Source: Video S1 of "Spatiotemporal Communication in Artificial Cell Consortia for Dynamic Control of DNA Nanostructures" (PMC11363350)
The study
The authors build artificial cells from giant unilamellar lipid vesicles (GUVs). "Sender" vesicles carry an enzyme that converts an added substrate; "receiver" vesicles carry a pH-responsive DNA nanoswitch. No living cells are filmed.

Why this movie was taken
It is a time-lapse of urease-loaded senders mixed with receivers in one microscope chamber, with urea in the medium (25 mM in the matching figure; not stated for the movie itself). Urease makes ammonia, a base, from urea. Sender membranes are labelled green. Receivers have DNA in their interior carrying Cy3 (shown red) and Cy5 (shown blue, collected as FRET emission while exciting Cy3). The DNA is designed to be a closed triplex at acidic pH (dyes close: low Cy3, high Cy5) and an open duplex at basic pH (dyes apart: higher Cy3 relative to Cy5). Single merged confocal view; 13 frames, printed clock 0 to 2 h, so about 10 min apart. Scale bar 10 µm.

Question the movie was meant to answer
Does the receivers' fluorescence change over time when senders and urea are present, and if so, when and in which vesicles?

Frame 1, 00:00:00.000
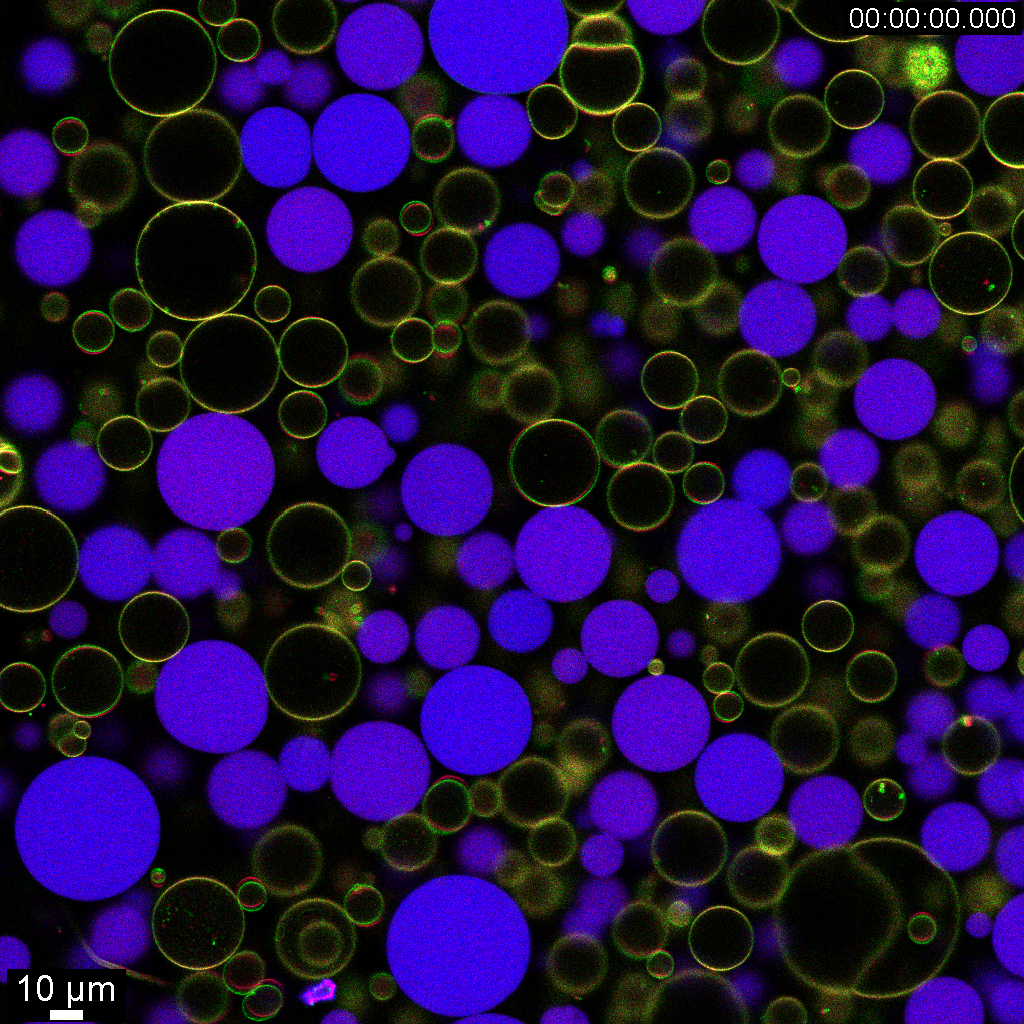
This is a two-population chemical signalling system built from lipid vesicles. Senders are marked only by their labelled membranes, and the urease they carry is unseen in their dark lumens. Receivers hold the dye-tagged DNA nanoswitch dissolved throughout their interior. Urease hydrolyses urea to ammonia and carbonate species. Uncharged ammonia crosses lipid bilayers readily, so it should leave senders, enter receivers and take up protons there. As the receiver lumen becomes more basic, the triplex strand should lose the protonated cytosines that such switches typically rely on, and let go. Cy3 and Cy5 would then separate, and Cy3 emission would rise as FRET falls. The movie asks whether and when this happens, and whether receivers near senders respond first.

At time zero the switch is mostly closed: FRET emission dominates Cy3 in essentially every receiver, as expected for an acidic lumen before much base has accumulated. The DNA fills receivers evenly, while the medium and sender lumens stay dark, so the membranes are retaining it. Receivers already differ somewhat in Cy3 share, even among neighbours, probably through uneven loading or starting pH. Those touching senders show no consistent shift. The weak Cy3-channel signal on sender membranes is probably dye bleed-through, not DNA.

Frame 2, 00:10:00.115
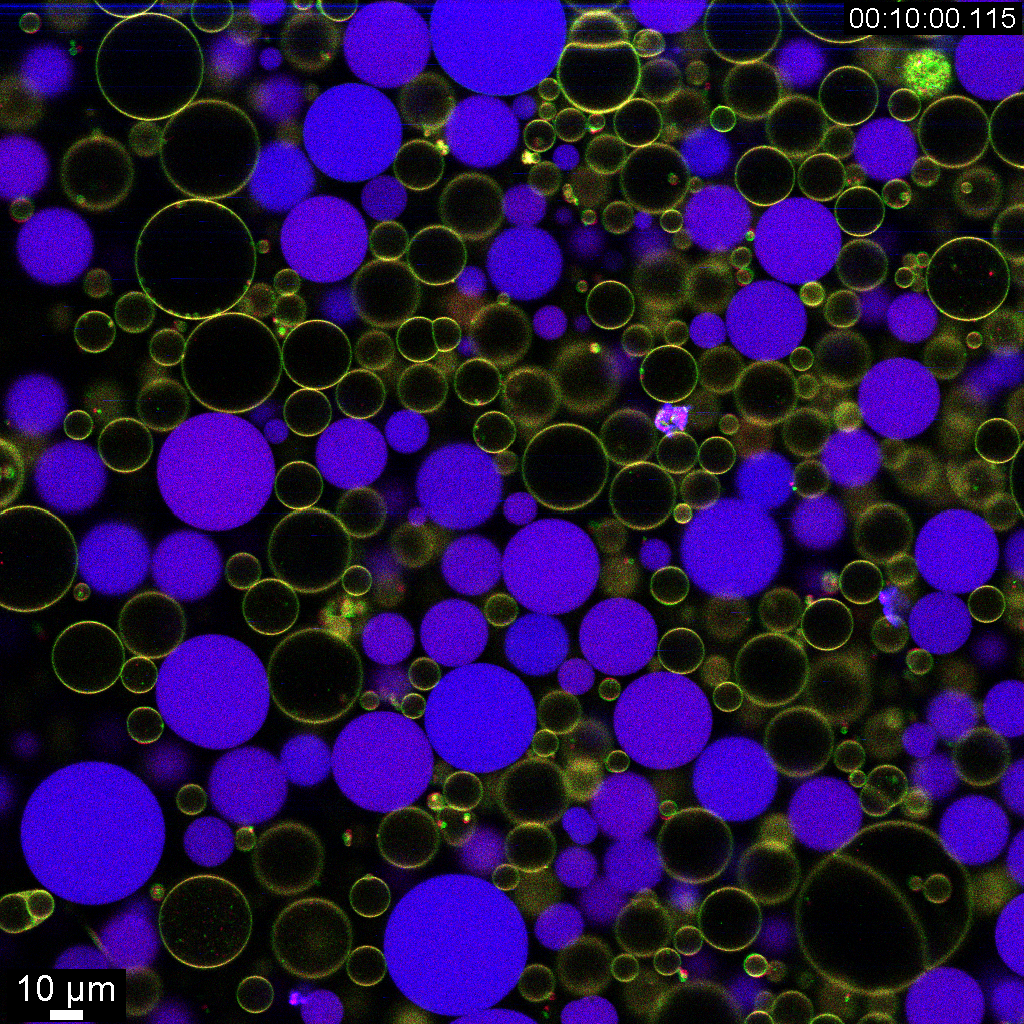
The switch has not visibly opened after ten minutes. Receivers that can be followed keep about the same Cy3-to-FRET balance, including those touching several senders, and the ones that began richer in Cy3 still are. Any ammonia made so far has therefore not carried receiver lumens through the switch's transition. A lag is plausible, since urea must first cross the sender membrane and the base must then titrate buffer in the medium and the receivers. Slow pH drift below the transition would be invisible here, so silence does not mean urease is idle.

What did change is packing. Many more small vesicles, mostly senders, now lie in the focal plane, probably still sedimenting. Cy3-channel and membrane-label rims, offset on many small senders at time zero, now largely coincide, suggesting these vesicles have stopped drifting between channel scans. Receivers stay evenly filled against dark medium, so the DNA remains enclosed. The few irregular clumps carrying both DNA dyes are probably collapsed receivers or DNA–lipid aggregates, not responding ones.

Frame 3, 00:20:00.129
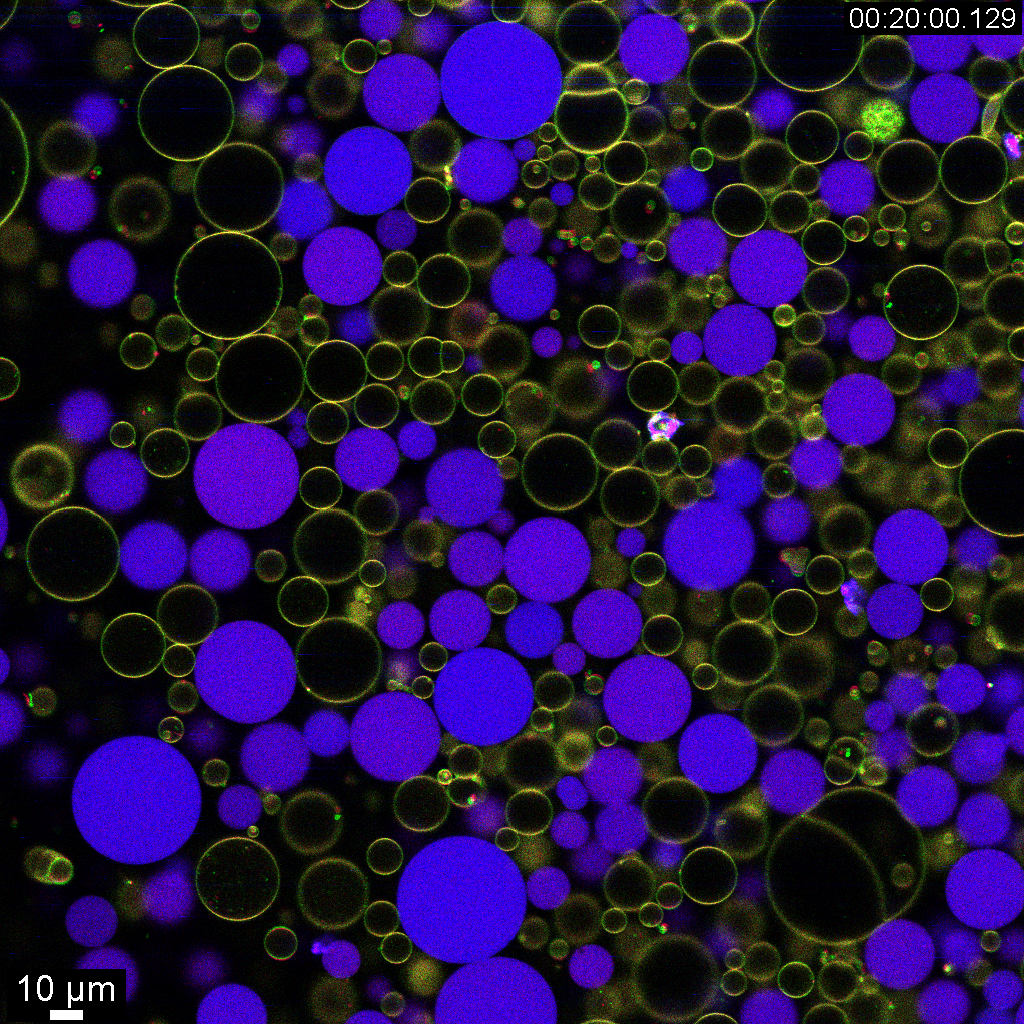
The nanoswitch remains largely closed at twenty minutes. FRET emission still outweighs Cy3 throughout the receivers, and the ones that started richer in Cy3 keep that difference. A few look marginally more Cy3-rich, but too weakly and inconsistently to call a response, and receivers pressed against senders are not ahead of isolated ones. Either the lumens are still below the switch's transition pH, or too little ammonia has arrived to overcome their buffering. This frame cannot separate those. Ammonia diffuses across tens of micrometres within seconds, so base production and buffering probably set the pace more than distance does, and a strong near-sender gradient need not form.

Most vesicles keep their neighbours, so the mixture has largely settled. Senders, receivers and the gaps between them all appear about a tenth smaller, which points to a change in image scale, not osmotic shrinkage. Receivers stay evenly filled with DNA in a dark medium, with no sign of general leakage.

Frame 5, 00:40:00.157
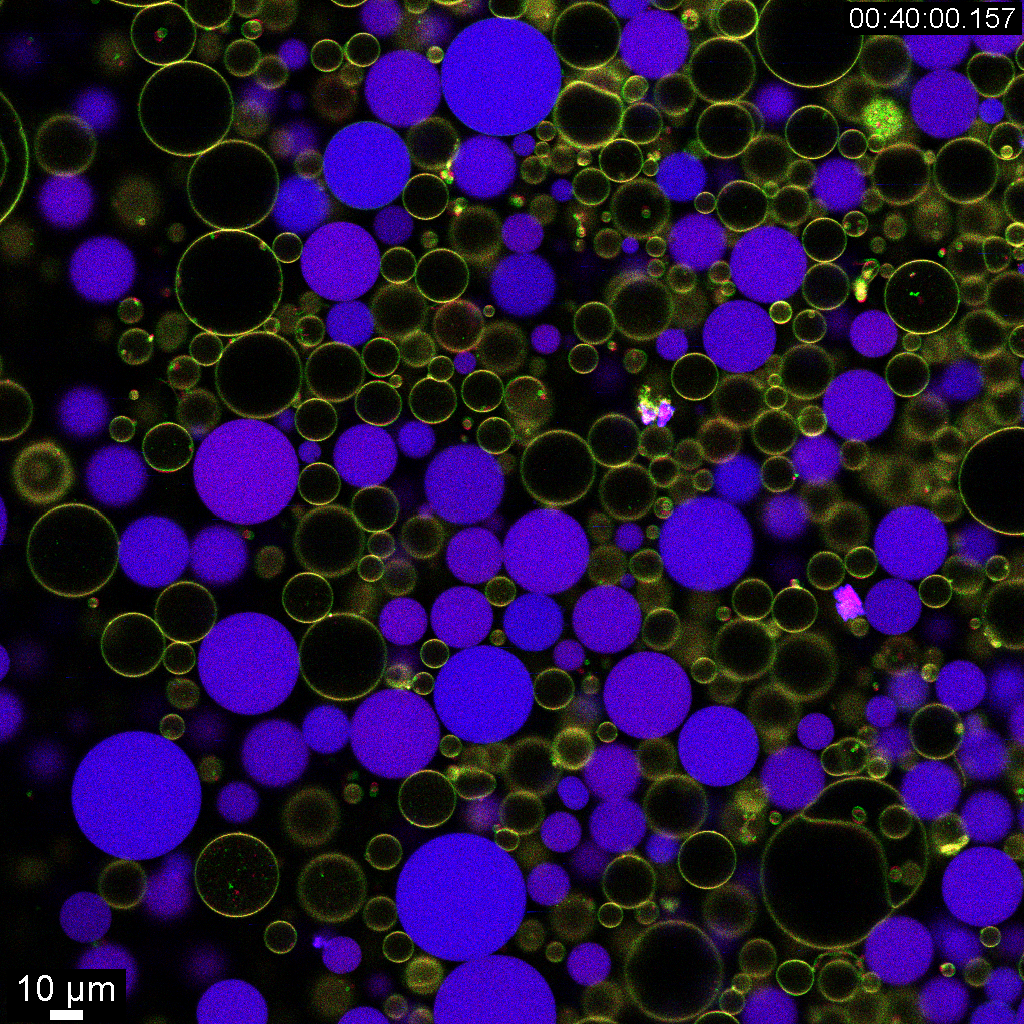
The receivers' nanoswitch is still mostly closed at forty minutes. FRET emission continues to dominate Cy3, and receivers embedded among senders look no different from isolated ones. Each trackable receiver keeps its own dye balance, so the earlier variation looks like a fixed property of each vesicle, such as loading or starting pH, and not early responders.

One likely brake is chemical. Near or below neutral pH, most ammonia made by urease would be held as ammonium, which crosses lipid poorly, and carbon dioxide from the same reaction can enter receivers and partly offset the base. Low urease activity would look the same.

A DNA-bearing clump beside one receiver became richer in Cy3 by thirty minutes and stayed so, while its neighbour did not change. Its DNA may be exposed to the medium, but it also changed shape, so turning or refocusing could explain this. In the large compartmented sender, the internal membrane has shifted from a smooth arc to a bulging septum, so the main lumen is rounding against its side pocket. The small vesicles in that pocket are not new; some were already enclosed there in the first ten minutes.

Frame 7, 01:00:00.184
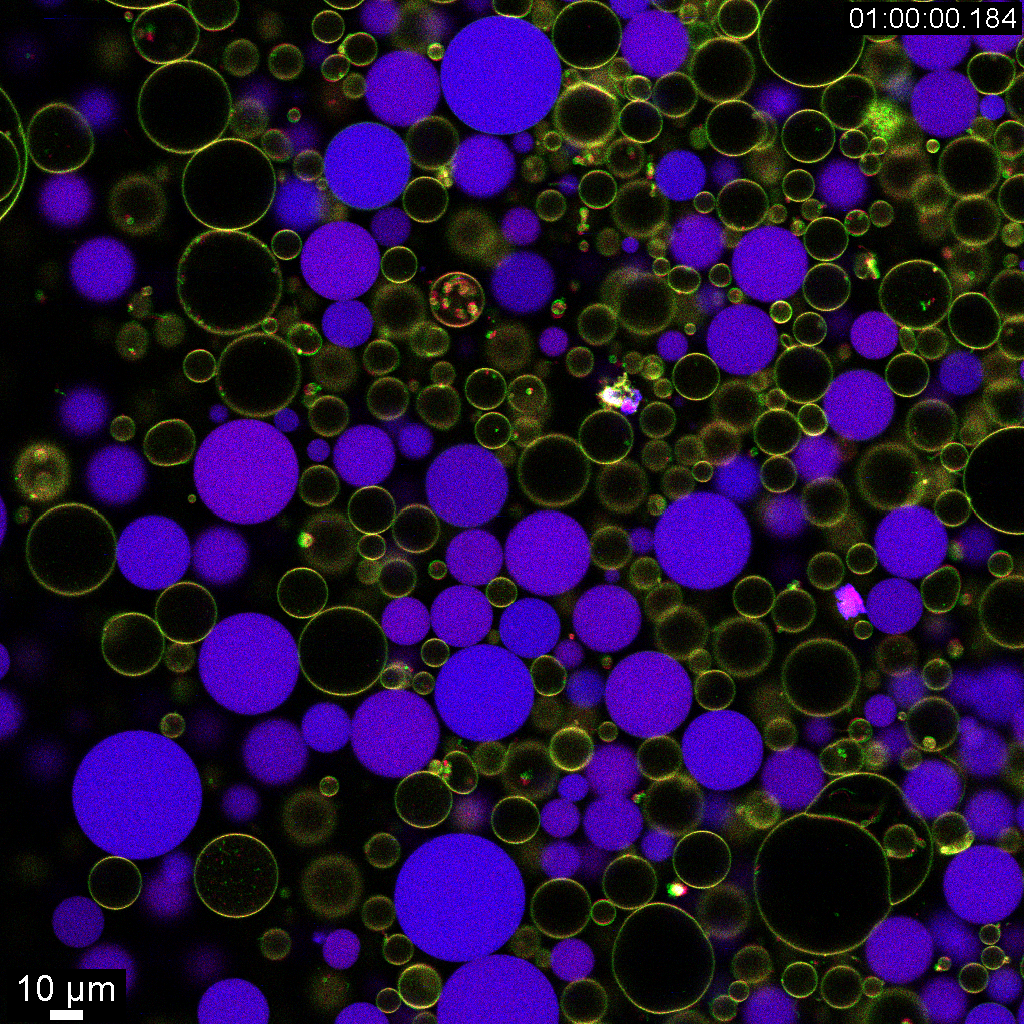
The receivers' switch is only beginning to open at one hour. FRET emission still dominates Cy3 throughout, but Cy3 is slightly higher than at 0:50 in nearly every trackable receiver, by about 6%, after staying within 1 to 2% per ten minutes before that. FRET emission barely changes, so refocusing, which would move both dyes together, does not explain it. The lumens have probably reached the acidic edge of the switch's transition. The rise is nearly population-wide and depends little on sender contact, and each receiver keeps its own dye balance on top of it, so base now seems to be reaching the whole mixture.

Membranes also remodel. In the large compartmented sender, the main lumen has rounded up and the side pocket bulges outward, making it look more like two vesicles sharing a septum. One sender beside the receiver with the attached clump is egg-shaped, but a smaller vesicle held that site at 0:40 and this larger one was there by 0:50, so it may simply be a soft newcomer pressed by its neighbours. Trackable receivers stay near round, which gives no sign of general water loss.

One vesicle with a Cy3-rich rim now shows bright internal patches; it also moved and came into focus, so these may have been there already.

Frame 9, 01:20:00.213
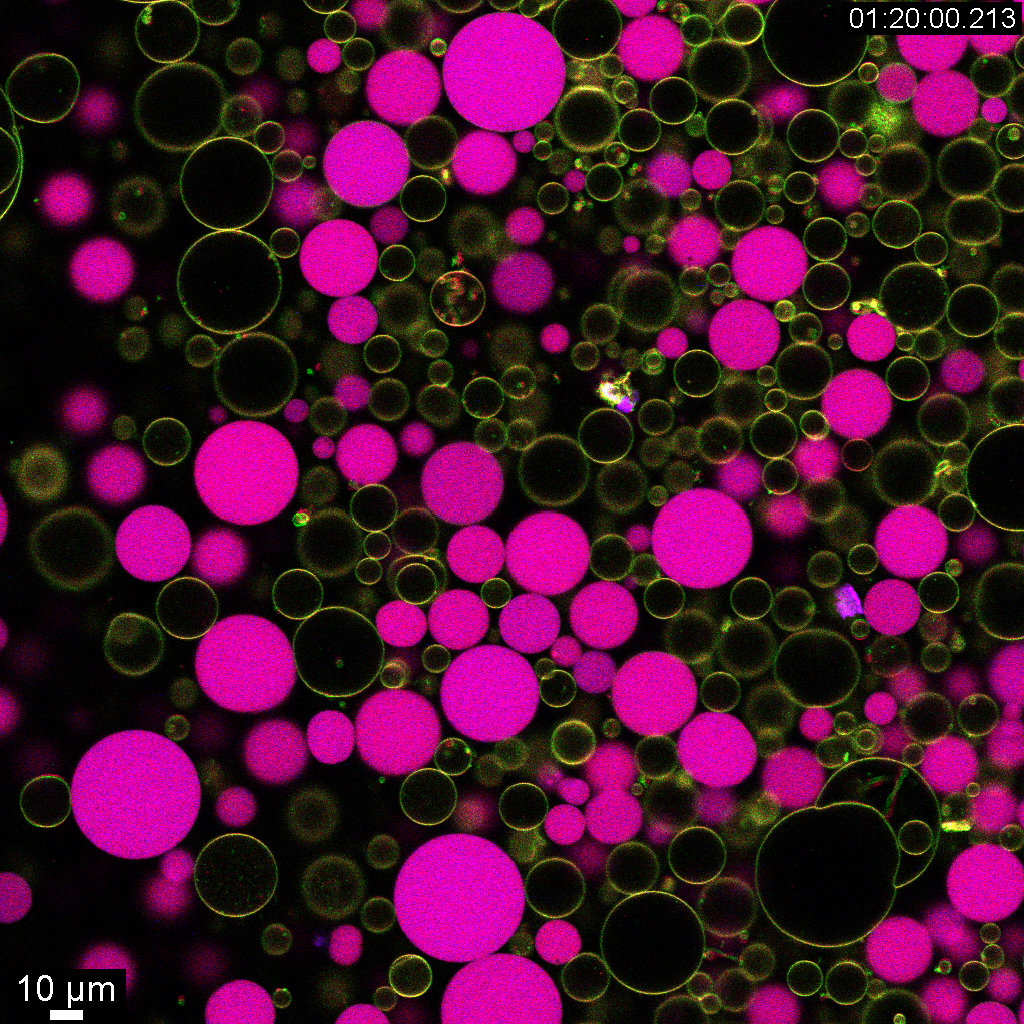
The receivers' nanoswitch opens in this interval. From a barely perceptible start at 1:00, Cy3 rises in every trackable receiver, by about 70% at 1:10 and to nearly three times its 1:00 level at 1:20, where it exceeds FRET emission in all of them. FRET emission falls by about a fifth. Opposite changes are what separating the dyes should produce, so the lumens have probably crossed the transition pH. Sender rims do not brighten alongside, and the DNA-bearing clump gains no comparable Cy3, which argues against a detector change and weakens my suggestion that it sensed the medium early.

At 1:10, receivers in the sender-rich region are about half-way through their change, against about a quarter where senders are sparse; by 1:20 the laggards have nearly caught up. Progress follows how densely senders lie within some 30 µm, while touching a sender adds little beyond that, which suggests a regional gradient in base supply. Initial Cy3 share shifts each receiver's balance but hardly its progress.

The long lag followed by a fast change fits buffer exhaustion, with urease's pH-dependent activity possibly accelerating it; urease vesicles in other work show such a pH clock, synchronized by fast ammonia transport (PMC9007528). Substantial FRET-channel signal persists, from incomplete opening or Cy3 bleed-through. DNA stays enclosed, so the signal crossed the membranes without general leakage.

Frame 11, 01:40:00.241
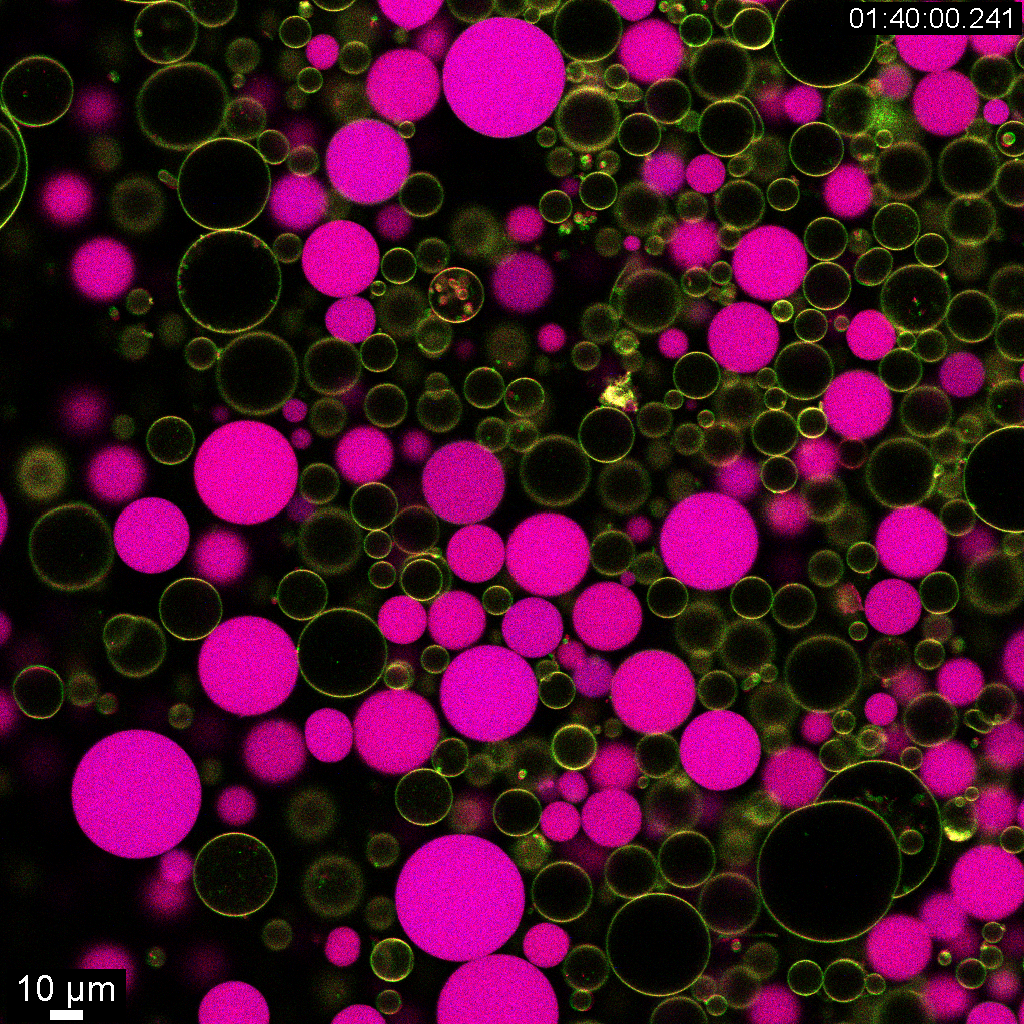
The nanoswitch has reached a plateau: receivers hold the Cy3-rich balance they had at 1:20, with at most a slight further rise in a few, and regional differences have largely gone. Most of the detectable opening is therefore complete, but this does not show that urease has stopped, because an open switch cannot report further alkalinization. The remaining differences are still vesicle-specific.

Two separate DNA-bearing clumps changed together. By 1:30 the one beside the right-hand receiver loses most of its FRET signal, leaving faint Cy3-channel residue, and the central clump loses its FRET-rich patch progressively while its lipid stays bright. Exposed DNA probably detached or dispersed as the medium became basic; opening alone should have preserved Cy3. Refocusing is possible, though less likely for both.

One upper receiver shifts by 1:30 and is missing by 1:40, leaving a dark gap. It may have burst and diluted its DNA or left the focal plane. Other receivers still retain DNA.

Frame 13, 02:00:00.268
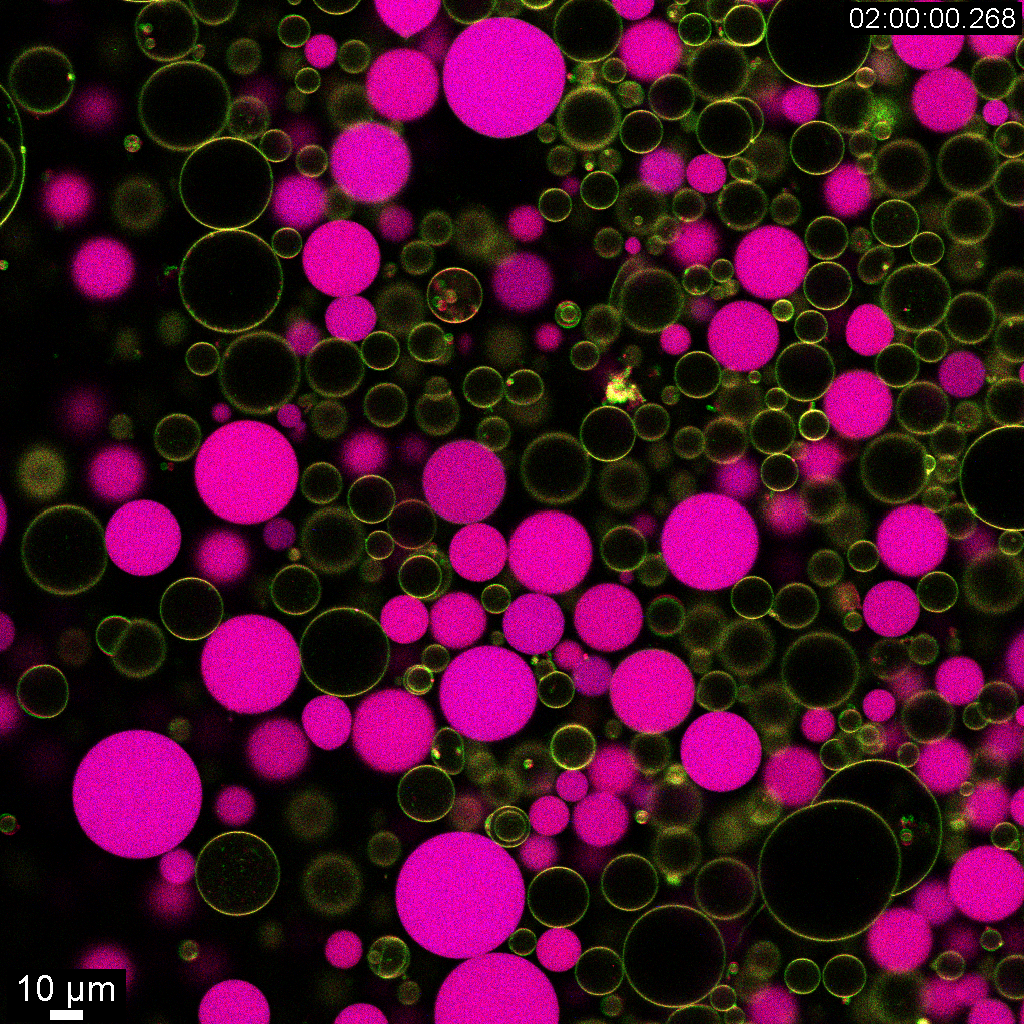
The receivers stay at their switched plateau to two hours. Each trackable vesicle keeps the Cy3-rich balance it had at 1:40, and those among many senders match those in sparse areas. With no sign of reversal, the lumens have probably stayed basic enough to hold the triplex open. The saturated switch cannot tell continued urease activity from urea exhaustion. The overall response is therefore a delayed, population-wide transition that starts faintly by 1:00 and is nearly complete by 1:20. Its timing fits urease-made base, but only controls lacking urea or urease could prove that.

Membranes remain mobile while the DNA signal holds steady. By 1:50 one sender in the central cluster is oval with bright lipid inside. A receiver at the upper edge, nearly round when it came into view at 1:40, draws out a point by 1:50 that is sharper at 2:00; a small vesicle lay beside the tip, so adhesion or a tether probably pulls it. Several small vesicles moved or changed focus. The missing upper receiver's gap stays dark, so it has not returned to this plane, but bursting remains unproven. The remaining receivers still retain their DNA against dark medium.

